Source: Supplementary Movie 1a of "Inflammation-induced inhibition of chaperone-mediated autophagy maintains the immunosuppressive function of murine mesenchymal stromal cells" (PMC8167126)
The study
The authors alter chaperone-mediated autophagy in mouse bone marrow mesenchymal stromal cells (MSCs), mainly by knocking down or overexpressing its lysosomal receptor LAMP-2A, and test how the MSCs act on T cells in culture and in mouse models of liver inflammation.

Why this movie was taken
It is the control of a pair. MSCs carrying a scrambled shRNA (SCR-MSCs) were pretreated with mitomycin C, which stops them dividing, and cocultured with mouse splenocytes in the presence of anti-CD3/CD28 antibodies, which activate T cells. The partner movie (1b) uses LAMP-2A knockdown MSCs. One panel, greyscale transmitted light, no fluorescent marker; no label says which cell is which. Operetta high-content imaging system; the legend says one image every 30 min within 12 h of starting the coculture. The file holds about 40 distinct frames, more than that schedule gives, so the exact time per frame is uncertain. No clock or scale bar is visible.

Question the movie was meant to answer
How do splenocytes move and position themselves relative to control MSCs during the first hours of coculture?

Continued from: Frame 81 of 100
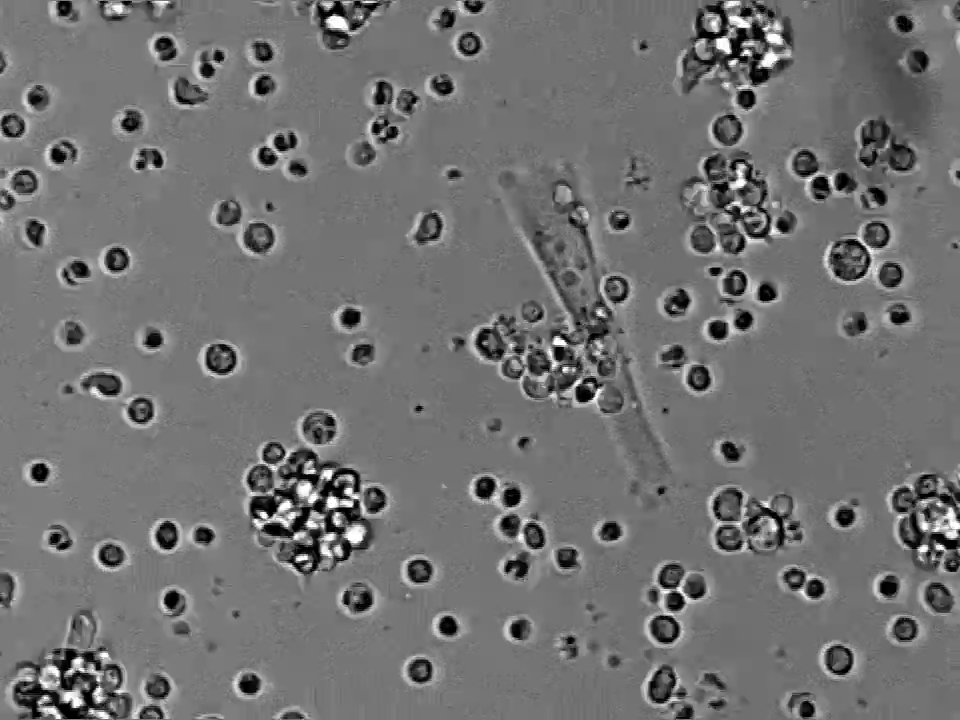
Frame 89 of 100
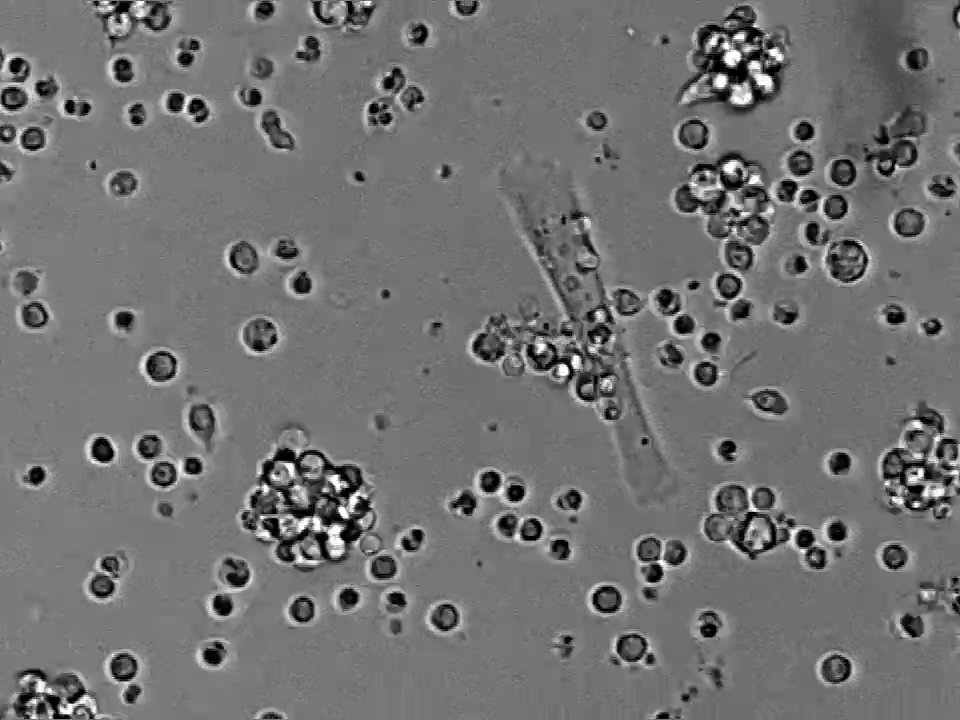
The splenocyte clusters are now holding their positions while cells shift within them. The cluster anchored at the central MSC's mid-body still spans the same stretch of flank, but it is thinner, and several rounded cells now lie over the MSC and down its near edge. Some probably crawled onto the MSC while others left. This supports durable local adhesion with exchange of members, not steady accumulation. The two cells over the upper end appear to have moved toward mid-body, and the cell on the opposite flank has become pointed, consistent with active crawling or adhesion.

The left aggregate has kept its place and size although its visible cells have rearranged, so compact splenocyte clusters last just as well without a visible MSC. The cluster I called looser at upper right has tightened again. The MSC has broadened its thin ends slightly, probably by actin-driven spreading, without a matching gain in partners there.

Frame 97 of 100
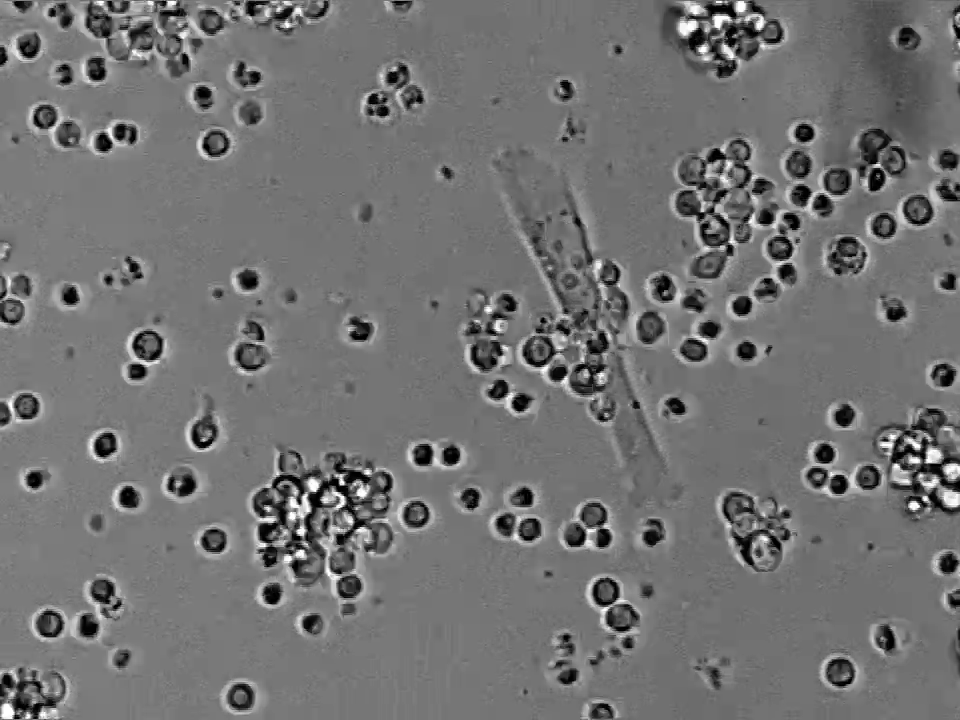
Some splenocyte clusters are now loosening, both on the central MSC and away from it, while others stay compact. The MSC's mid-body still anchors a core of cells, but the group's outer part has nearly separated, and the cells over the MSC's upper body have mostly gone. On the opposite flank, two rounded cells now touch the MSC and a third lies just off it, so contact is less lopsided. The MSC has hardly moved; splenocyte crawling and changing adhesion probably explain this exchange.

The left aggregate keeps its place but has spread slightly and frayed into distinguishable cells at its rim, and the nearest cluster to the right of the MSC's upper end is flatter and less tightly packed. The clusters at the right and upper edges of the field remain dense, so this is not a general collapse of adhesion. LFA-1-type contacts may be weakening locally, although earlier clusters loosened and tightened again. Loosening away from the MSC needs no MSC-specific signal.

The long-stationary large round cell has lost its sharp outline and now has a small rounded body beside coarse granules. It may be breaking up by apoptosis, or a smaller cell may overlie it.

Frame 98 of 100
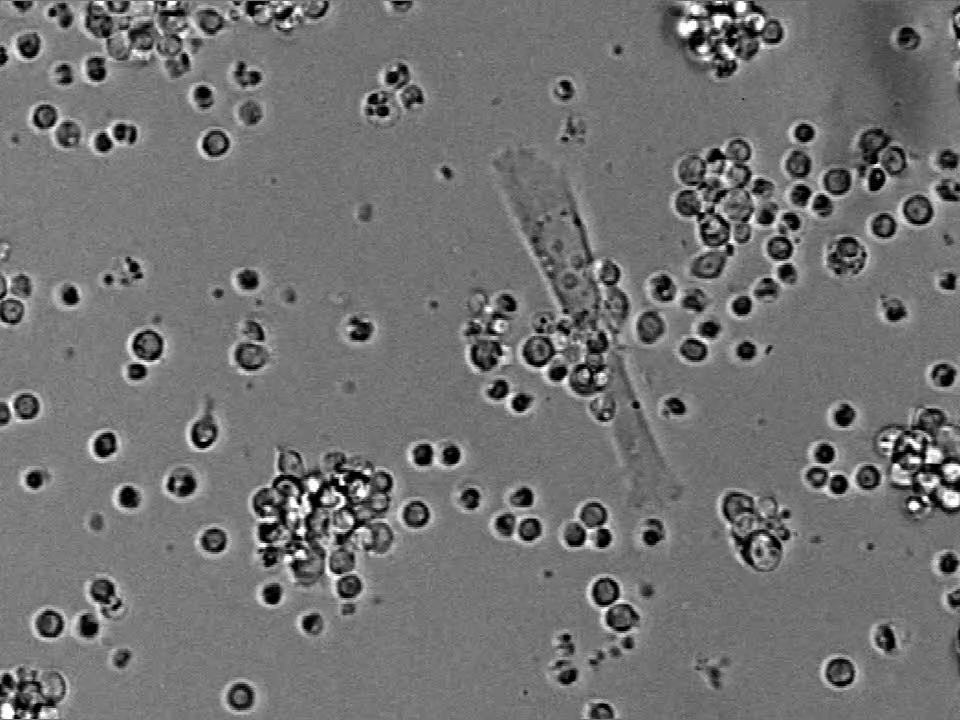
Neither the splenocytes nor the MSC has visibly changed: every cell keeps its position and shape, including loose cells that move widely between successive recorded images. This is almost certainly the same recorded image repeated, so the stillness is not a pause in crawling, and it cannot show whether the cluster loosening I described last time continues.

The slightly cleaner view does support the central MSC being intact. Its nucleus, with a few round, probable nucleoli, lies just above the splenocyte-covered mid-body, granules surround it, and thin spread margins persist at both ends, so the MSC shows no obvious sign of rounding up or dying under its partners. On the flank opposite the main group, the lower of the two touching splenocytes looks flattened along the MSC's edge, consistent with adhesion rather than chance settling. The large granular cell still holds its small rounded body, leaving apoptosis versus an overlying cell unresolved.

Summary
Activated splenocytes repeatedly form and break contacts with one another and with adherent MSCs. Anti-CD3/CD28 probably promotes this through LFA-1–ICAM-1 binding, and MSC chemokines may add to it, but neither is visible here. The file holds only 13 distinct recorded images (frames 1, 6, 14, 22, 31, 39, 47, 56, 64, 72, 81, 89 and 97), each shown for several frames. At the stated 30 min they would span 6 h; filling 12 h would need hourly images.

At frame 1 the splenocytes were mostly dispersed, with small clusters and several cells on one flank of the central MSC. By frames 14–31 they had built larger aggregates, the biggest with no visible MSC beneath. That mass lost more than a third of its area by frame 39, but a compact aggregate then persisted to the end. The MSC gained contacts on both sides of its middle at frame 56, lost many by 64, and anchored a compact cluster at mid-body by 81. This cluster thinned by 89 and loosened by 97, leaving a core; some other clusters stayed dense.

The MSC stayed attached but lengthened by about half, mainly by extending its upper end, and became narrower. Its nucleus moved along the cell.

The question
The movie answers this partly. Splenocytes contact the control MSC throughout, and a group stays near the middle of one flank from about frame 14, with probable exchange of members. Contact is local, uneven and reversible (frames 56, 64, 81, 97). Over the whole margin, the ground just outside the MSC is no more densely occupied than ground elsewhere in the field; only the middle of one flank is often crowded. Cells lying over the MSC were not included in that comparison. Equally durable splenocyte clusters form without a visible MSC beneath (frames 47–97), so clustering alone is not evidence of recruitment.

In other work, activated human T cells crawl on ICAM-1 at about 5 µm/min [PMC3428288], so the gaps between images are too long to track cells here. Directed attraction cannot be separated from random crawling, passive displacement and sticky retention. Only one MSC is clearly followed and splenocyte types are unlabelled.

In the partner movie, loose splenocytes pack the angle between two arms of the knockdown MSC by its second recorded image, and a compact mass lies at one arm's end. That fits a review's account that LAMP-2A knockdown raises T-cell suppression and that chaperone-mediated autophagy lowers MSC CXCL10 and iNOS [PMC9273769]. One differently shaped MSC per movie cannot establish it; many fields with matched quantification are needed.

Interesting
1. The MSC's nucleus crosses its contact zone. It lies below the splenocyte-covered middle at frames 14–22 and above it by frame 56, while the contact zone barely shifts. Splenocyte contact might polarise the MSC, or it may simply be migrating. I am fairly sure of the change, unsure of its cause. Compare labelled MSC nuclei with and without splenocytes.

2. Contacts persist at mid-body while the thin ends become sparse. On the opposite flank, at least one cell sits near the same spot in every recorded image from frame 22 to 97, either one cell or successive occupants. This could reflect a patch rich in ICAM-1 or VCAM-1, or splenocytes binding around a few anchored cells. I am moderately confident in the pattern, from one MSC. Image these adhesion molecules live and block them or LFA-1.

3. The large, nearly stationary round cell looks steady until frame 72, more speckled at 81–89, and by 97 has lost its sharp outline and contains or carries a small rounded body. It could be dying, a phagocyte that has engulfed a neighbour, or overlapped by another cell; confidence in the cause is low. Annexin V, a myeloid marker, a pH-sensitive splenocyte label and z-stacks would distinguish these.

